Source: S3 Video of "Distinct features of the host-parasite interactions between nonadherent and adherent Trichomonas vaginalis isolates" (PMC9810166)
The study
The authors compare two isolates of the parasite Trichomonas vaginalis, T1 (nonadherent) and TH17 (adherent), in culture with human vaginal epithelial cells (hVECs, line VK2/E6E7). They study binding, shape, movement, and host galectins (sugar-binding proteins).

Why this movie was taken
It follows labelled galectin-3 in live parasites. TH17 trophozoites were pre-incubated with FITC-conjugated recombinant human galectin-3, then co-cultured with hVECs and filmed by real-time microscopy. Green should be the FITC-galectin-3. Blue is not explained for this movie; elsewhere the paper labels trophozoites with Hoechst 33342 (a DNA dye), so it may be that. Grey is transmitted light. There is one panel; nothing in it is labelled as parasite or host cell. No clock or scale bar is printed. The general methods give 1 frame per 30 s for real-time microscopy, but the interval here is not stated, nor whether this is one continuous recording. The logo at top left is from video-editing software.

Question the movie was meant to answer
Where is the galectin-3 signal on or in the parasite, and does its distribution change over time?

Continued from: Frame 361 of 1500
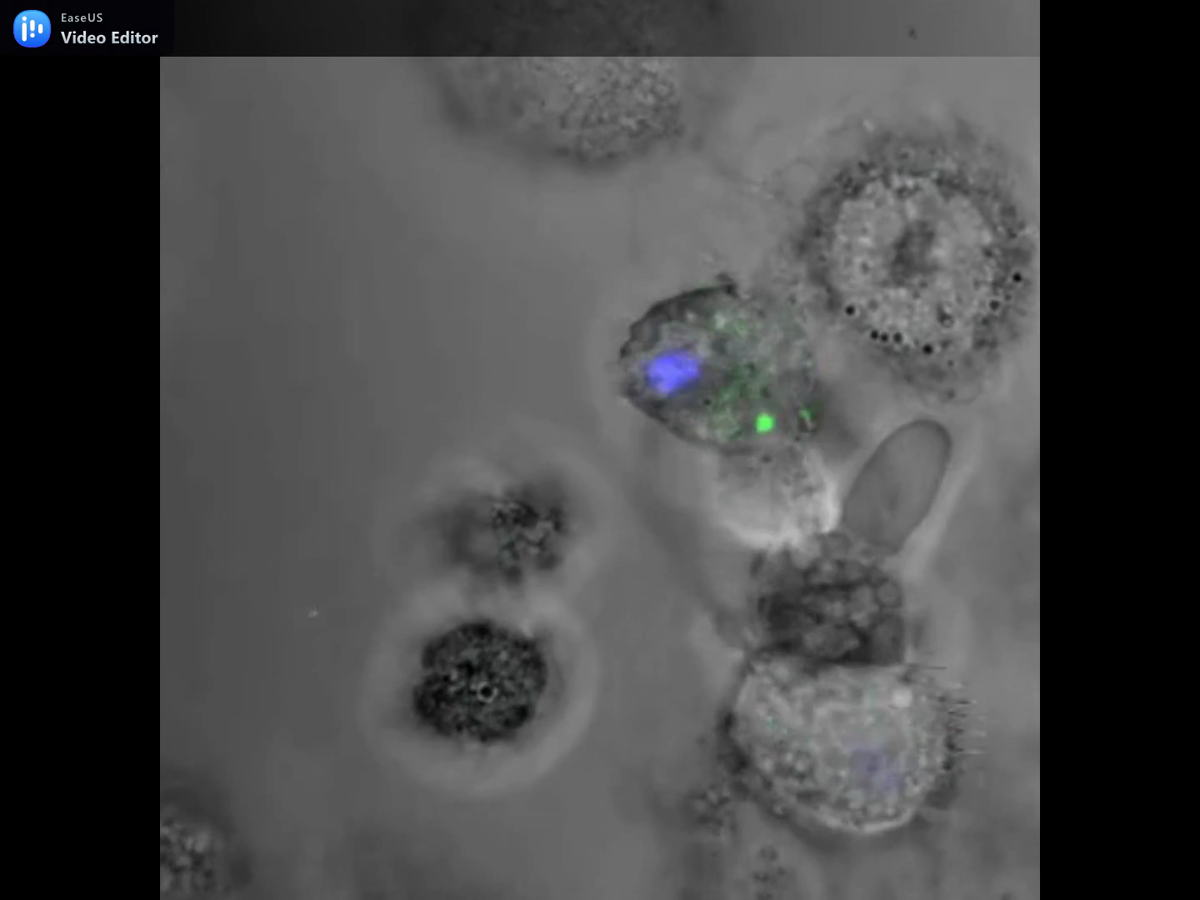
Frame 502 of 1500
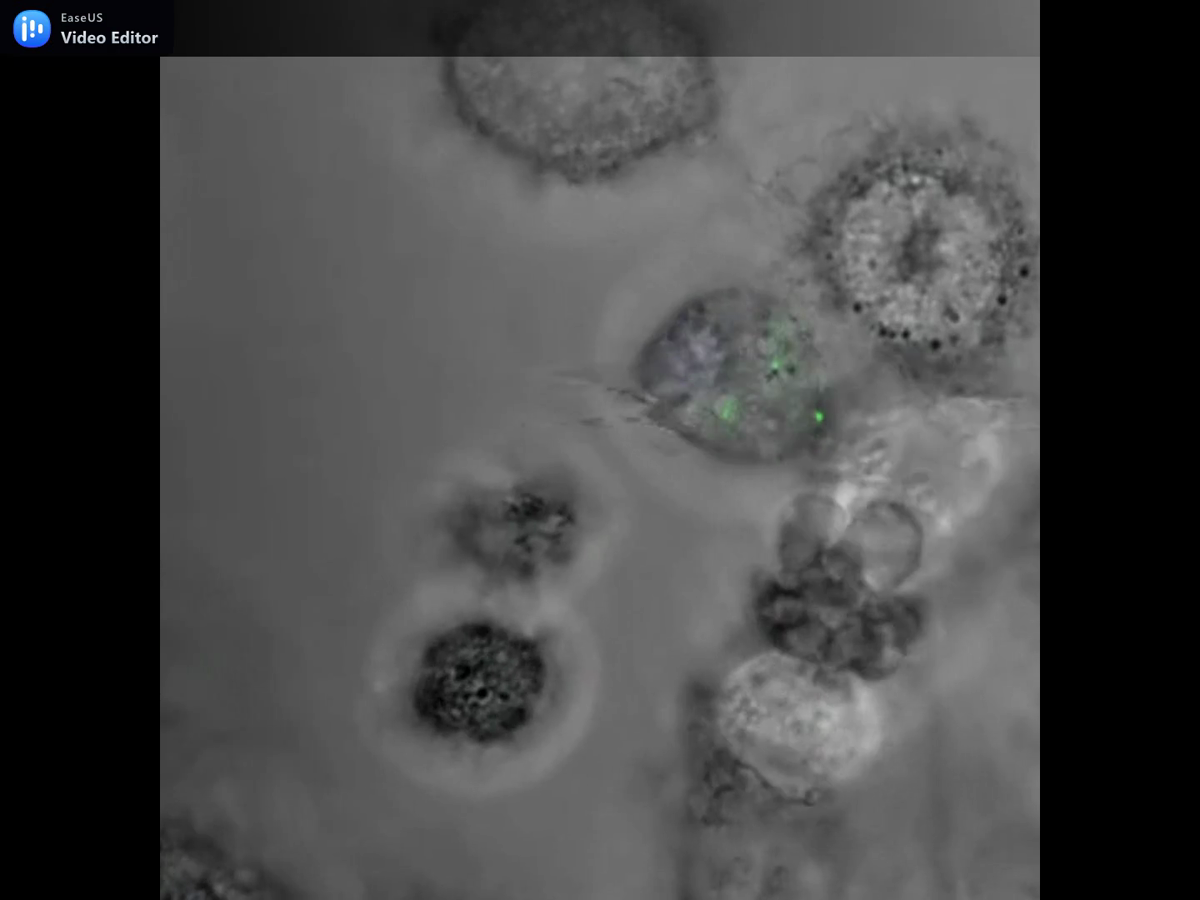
The blebbed cell keeps deforming while parasites crowd it. Its blebs separate into rounded lobes, and the smooth elongated body attached to it shortens into a pale sphere beside a similar new one, as expected of a large bleb rounding up, although tilting could also shorten it. Neither carries visible galectin-3.

The second trophozoite holds on through repeated reshaping: it narrows, briefly re-spreads with its flagella-like fringe, then becomes a compact oval. Its galectin-3 appears near the contact, then mainly away from it, and finally disappears, probably out of focus, so sustained adhesion does not require a visible cluster at the contact.

The first trophozoite keeps rocking: its nucleus flashes into view about nine times while the neighbouring epithelial cell stays equally sharp, and flagella-like filaments at the nuclear end show mostly between flashes. Its lectin stays opposite, with large foci coming and going among vacuole-like bodies as it turns, while the marginal spot shifts only slightly. The third cell slides toward the epithelial cell, at first with a galectin-3 punctum and later with none visible. A bright particle appears in the medium, possibly a drifting lectin aggregate.

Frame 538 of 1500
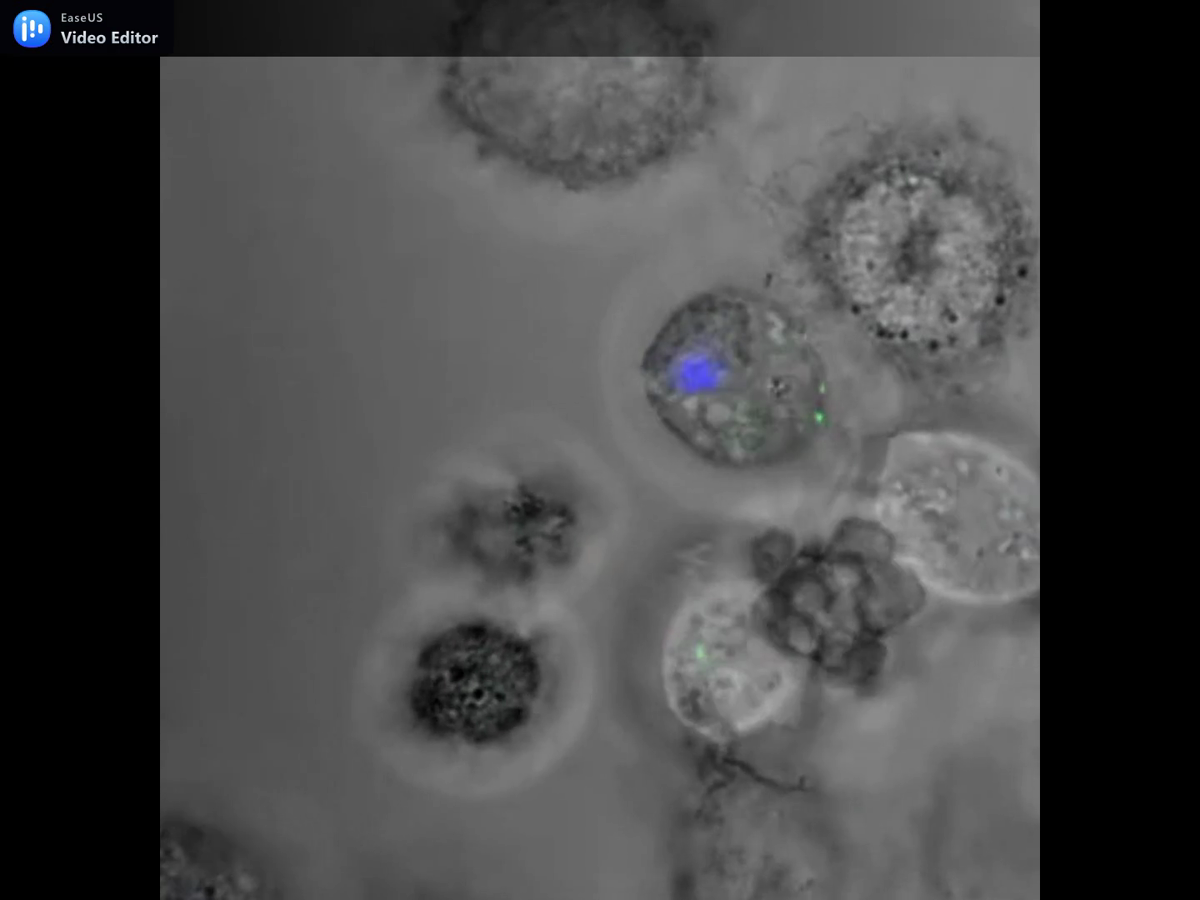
The second trophozoite crawls around the blebbed cell while keeping contact. It slides from beneath that cell to its flank, the flank facing the dark cells, and ends rounded with a faint flagella-like fringe. Its attachment is therefore probably mobile, repeatedly made and released. Its one or two galectin-3 puncta come and go and end inside the body, away from the contact, again arguing against a stable lectin bridge there. The third cell comes into view on the blebbed cell's other side, with a faint galectin-3 punctum and nuclear label supporting its identity as a preloaded parasite.

The blebbed cell shows new rounded lobes as older ones shrink or darken, consistent with continuing cortical failure, though it may also be turned by the moving parasite.

The first trophozoite goes on rocking: its flagella-like filaments mostly show while its nucleus is faint and drop from view each time the nucleus sharpens. Large galectin-3 foci appear close to the nuclear half before finer puncta return to the opposite half, so I overstated its polarity: it is a bias, not strict exclusion. The marginal spot remains fixed.

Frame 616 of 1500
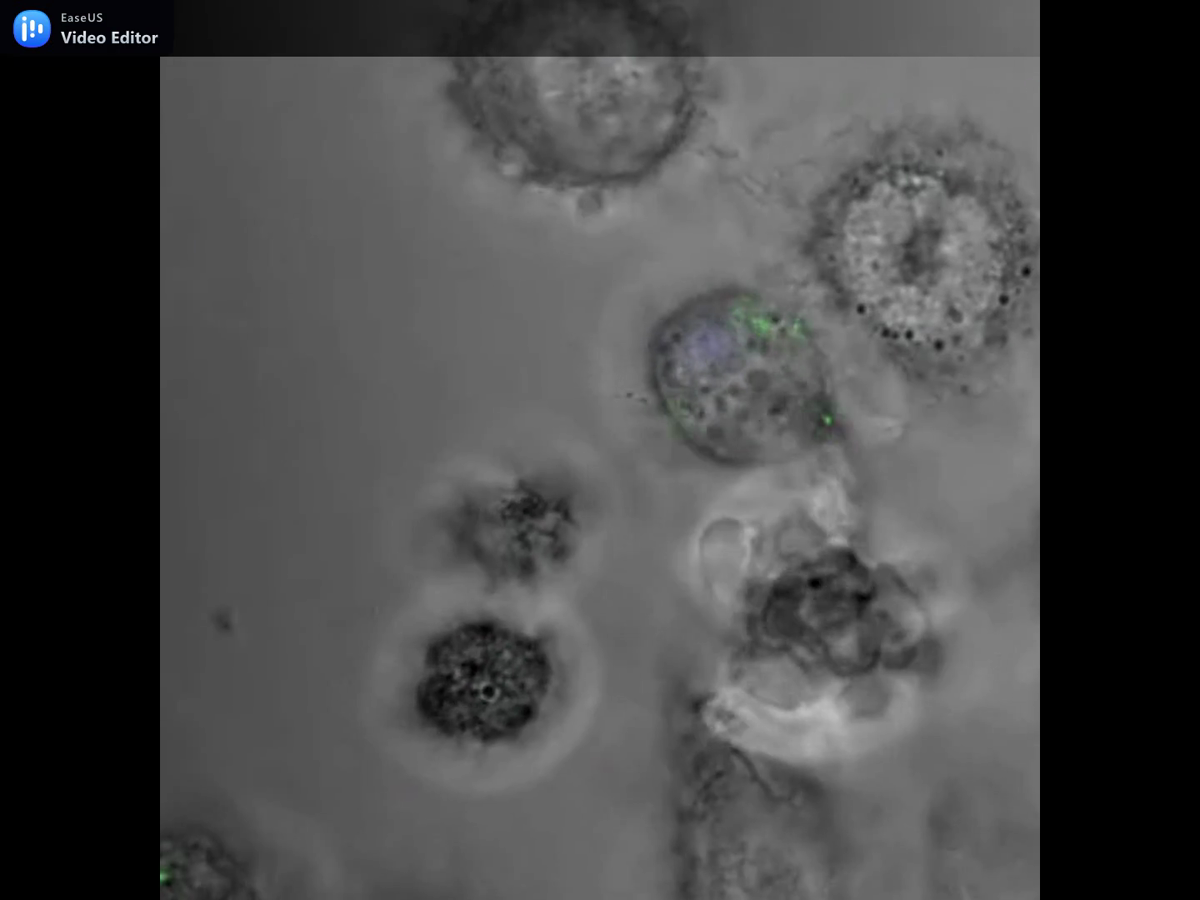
Two parasites now wrap the blebbed cell from opposite sides. The second trophozoite draws down to a small granular end, then re-spreads and finishes as a thin crescent beneath that cell. The third shifts from its flank to the side facing the first trophozoite, alternately broadening and narrowing, and ends as a pale, deformable body over the blebs. Such reversible spreading fits actin-driven amoeboid adhesion; neither engulfs the cell. Their sparse galectin-3 puncta appear only briefly, with no persistent cluster at either contact. Large pale blebs swell between cell and parasite, consistent with worsening injury.

The first trophozoite stops rocking at about frame 590 and settles, its nucleus now steadily faint. Its galectin-3 changes from central clusters and large foci to puncta along the margin facing the epithelial cell, with faint ones beside the nuclear end. The neighbouring epithelial cell looks unchanged, so a new resting orientation of the parasite explains this better than refocusing, and the posterior bias weakens further. The marginal spot persists.

A distant granular cell shows an edge galectin-3 spot, either preloaded or acquired.

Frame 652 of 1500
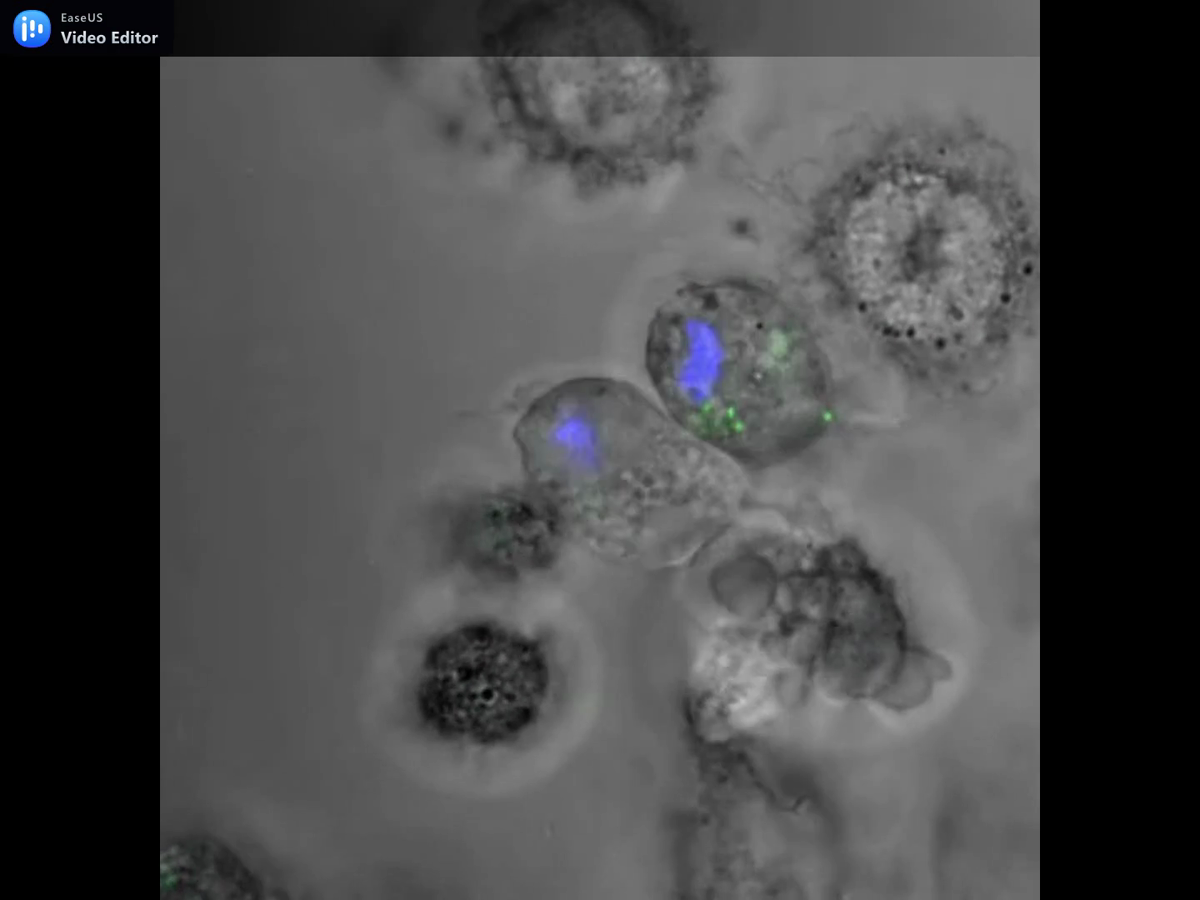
The third cell spreads out from the blebbed cell, and its probable nucleus and a comb-like, flagella-like fringe come into view at the same end, strengthening its identity as a trophozoite. It broadens into the gap below the first parasite. Its nuclear end then swings away from the blebbed cell, ending against the first parasite and the upper dark cell, while its granular rear stays near the blebs. This looks like an anterior end exploring while the rear stays attached. Only faint galectin-3 puncta lie among its granules, so this remodelling needs no conspicuous lectin cluster.

In the first trophozoite, galectin-3 condenses into one bright focus facing the epithelial cell, then breaks into puncta. Just as the third cell's nuclear end swings against it, its nucleus changes from a faint oval to a bright bar and a second cluster appears beside the nucleus. Stationary neighbours stay equally sharp, so the parasite has turned, perhaps jostled by the third cell, and brought this separate pool into view; neither migration nor transfer is shown. The marginal spot stays fixed.

The second trophozoite, probably the pale body, gathers into a granular mass against the blebbed cell, whose lobes continue to change.

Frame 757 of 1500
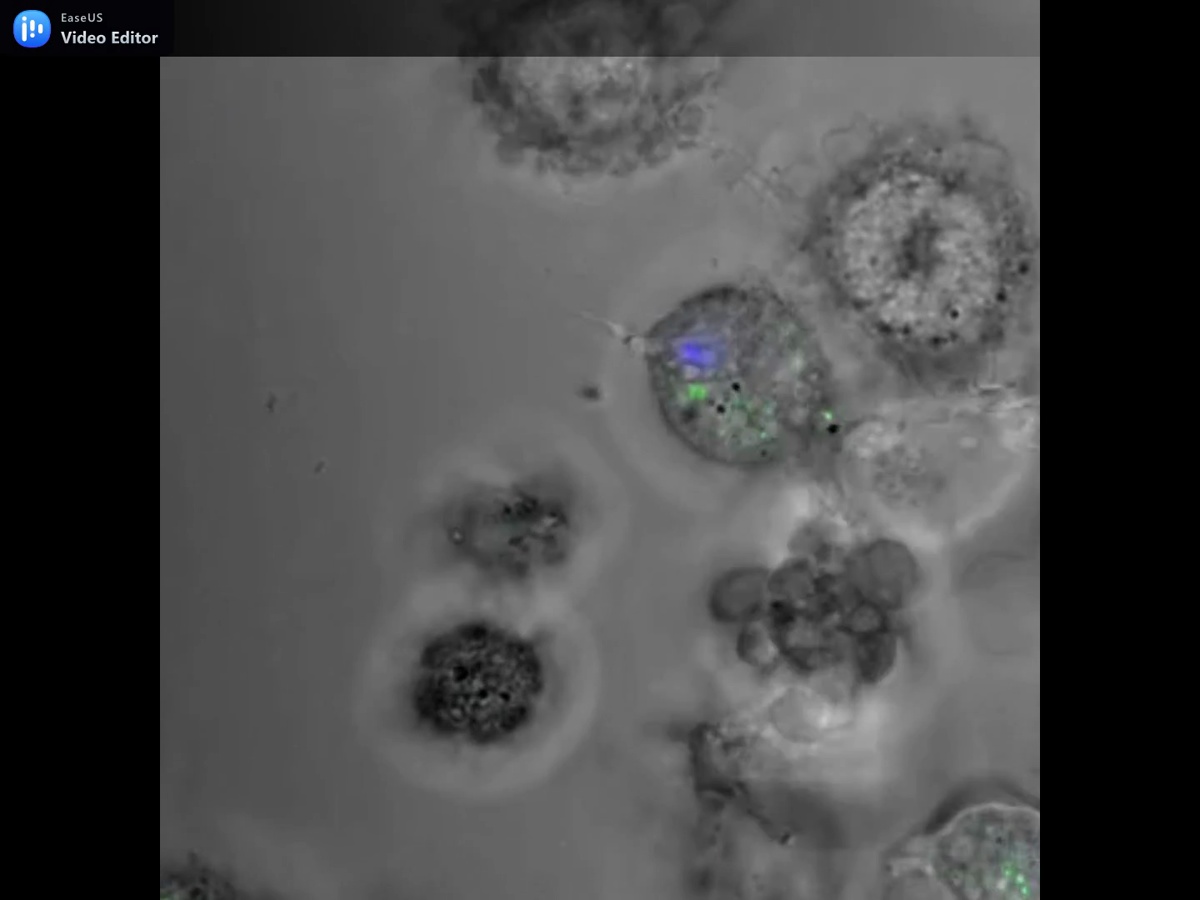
The third cell lets go of its exploratory position: it rounds against the first trophozoite, still joined to the blebbed cell by a thin dark strand, then is gone from there by the next view. A pale, granular body soon spreads between the first trophozoite, the blebbed cell and the epithelial cell. It is probably the third cell after crawling beneath its neighbour, because a flickering, comb-like fringe resembling beating flagella marks its far end, although no nuclear label or galectin-3 confirms this.

The first trophozoite becomes a teardrop, with flagella-like filaments projecting from a narrow tip at its nuclear end, and then holds this shape. Galectin-3 goes from fine puncta among many vacuole-like bodies to a bright focus near the tip and then beside the nucleus, with a cloud of puncta behind. This fits endocytic cargo moving and clustering, though tilting of the cell contributes, and further weakens a strictly posterior pool. The marginal spot stays fixed.

The blebbed cell breaks up into compact, rounded lobes, suggesting advancing damage, without visible galectin-3. A ruffled cell carrying abundant galectin-3 puncta enters near it, probably another preloaded parasite.

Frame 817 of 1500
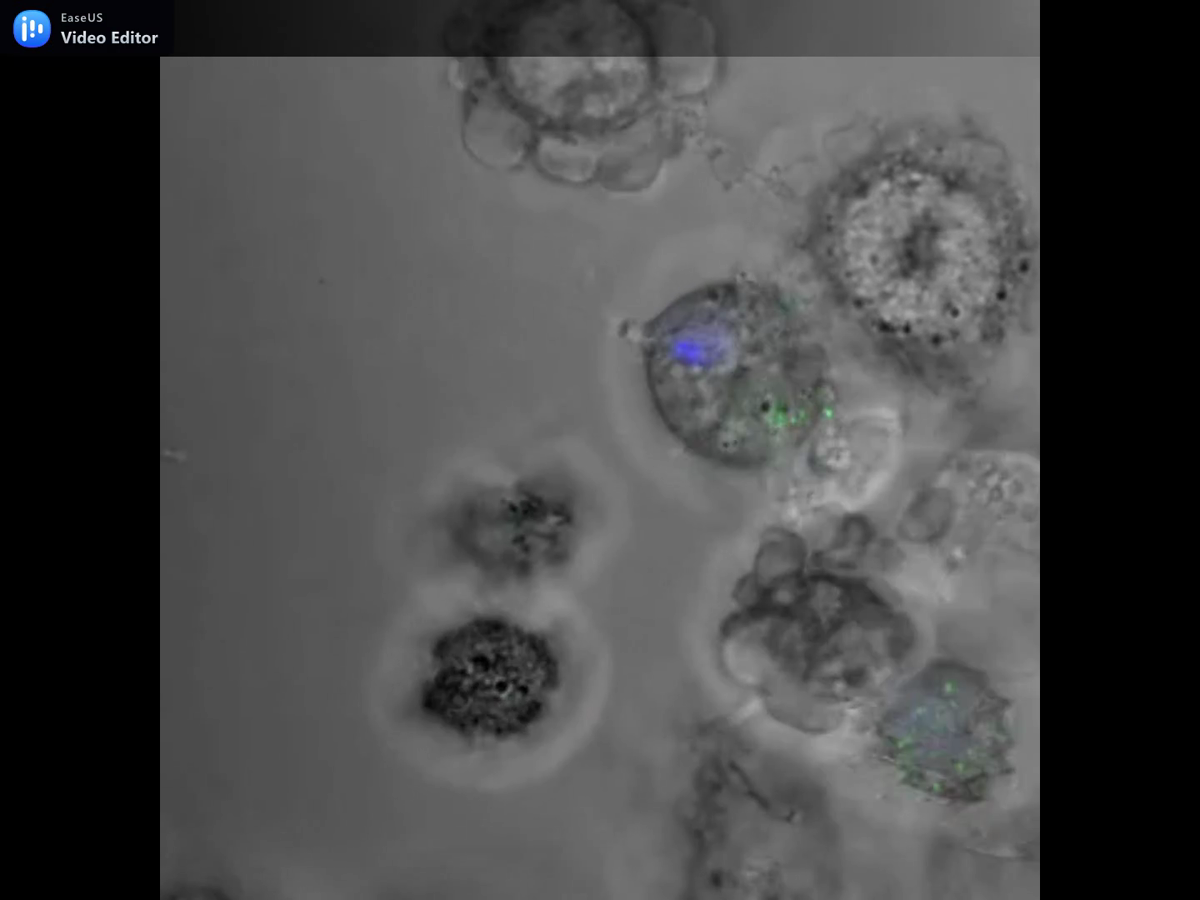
One parasite lets go of the blebbed cell as another docks. The second trophozoite, attached there for most of the movie so far, peels off beneath it as a stretched, two-part body, with faint nuclear label and a galectin-3 punctum, and is gone by about frame 805, so even this long adhesion was reversible. The incoming parasite, with a ruffled edge, probable nuclear label and many galectin-3 puncta, passes its far end, crosses quickly and settles on the blebbed cell. Its puncta blur to haze for a while; later its nucleus sharpens near a flagella-like fringe, and it ends with a jagged margin and puncta scattered through the body rather than gathered at the contact, so docking again needs no visible lectin cluster.

The blebbed cell inflates a large two-lobed bleb away from the newcomer, then loses it, consistent with continuing cortical failure. The epithelial cell farthest up, with no parasite visibly touching it, ends ringed by large clear blebs. Secreted parasite toxins or culture and light stress could explain that.

The first trophozoite's focus beside the nucleus disperses, and puncta finish near the fixed marginal spot, consistent with vesicle traffic or rotation of the cell. The pale fringed body keeps its oval form, then shifts away within a few frames, leaving a smaller rounded, granular body beside the first trophozoite; unlabelled, that remnant may be host bleb material.

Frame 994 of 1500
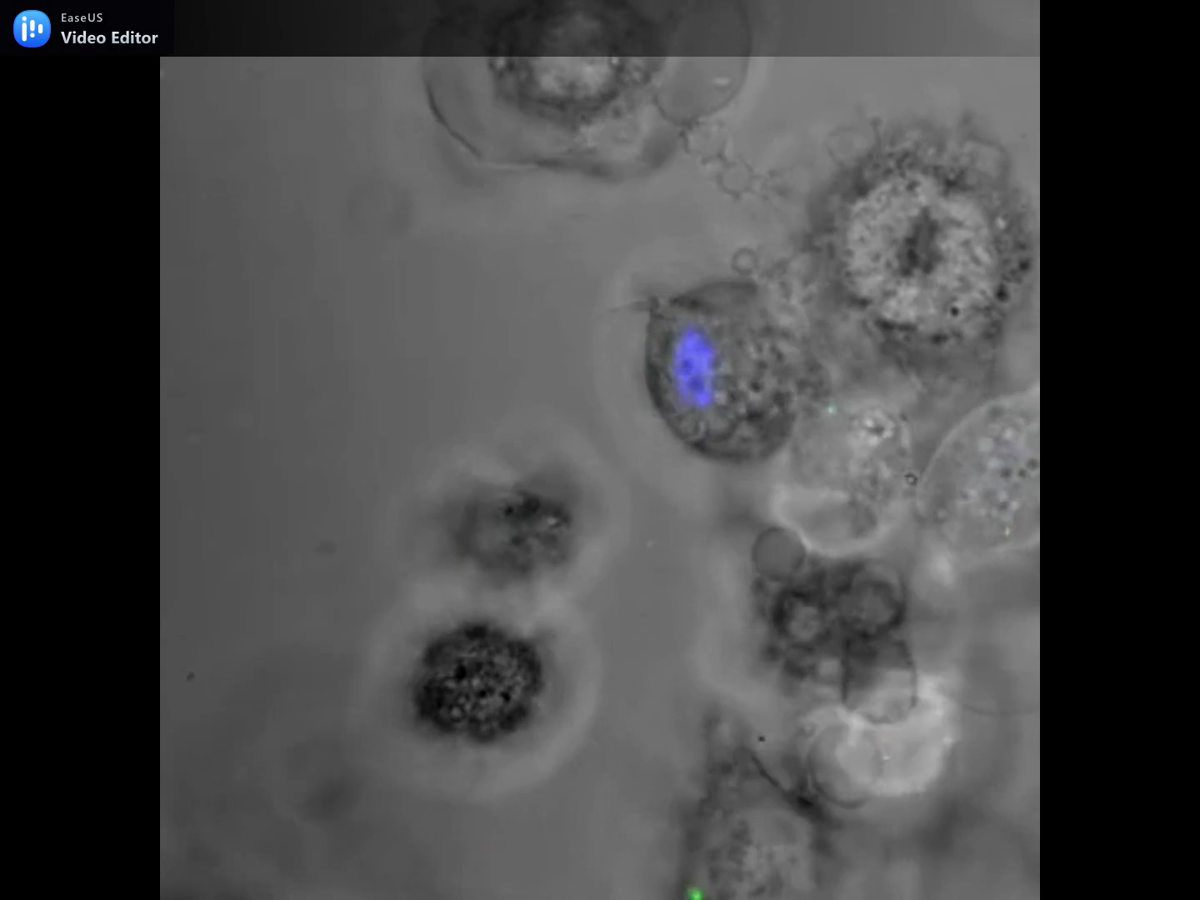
The newest parasite releases the blebbed cell and returns to it, so its docking is reversible. It keeps its fringed edge as it slides down that cell's flank, with a thin, stiff-looking process projecting from the end opposite its nucleus (about 823–919), probably the tip of the axostyle. It then becomes bright-rimmed and loses visible nuclear label as it slips out of the focal plane below, and by the end it touches a new bleb again. Its galectin-3 puncta lie mostly in the half behind the nucleus, without gathering at the contact. Its nuclear label looks lobed rather than the usual single oval, a small caution about its identity. Another nucleated cell with galectin-3 at its far edge presses against the blebbed cell and withdraws (826–841); a large vacuolated cell, possibly the same one, settles nearby later.

The first trophozoite's puncta dim steadily until almost none remain, then its nucleus appears larger and sharper. Neighbours stay equally sharp, so the parasite has turned; the external spot also dims by nearly half, so bleaching probably contributes to the loss. Its margin pulls back, leaving that spot outside, strong support for attachment to the substrate or the neighbouring pale body.

The blebbed cell repeatedly inflates and loses large blebs. The uppermost epithelial cell balloons, retracts almost completely and balloons again (retracted near 871 and 940), as if membrane detaches from a weakened cortex and is then pulled back.

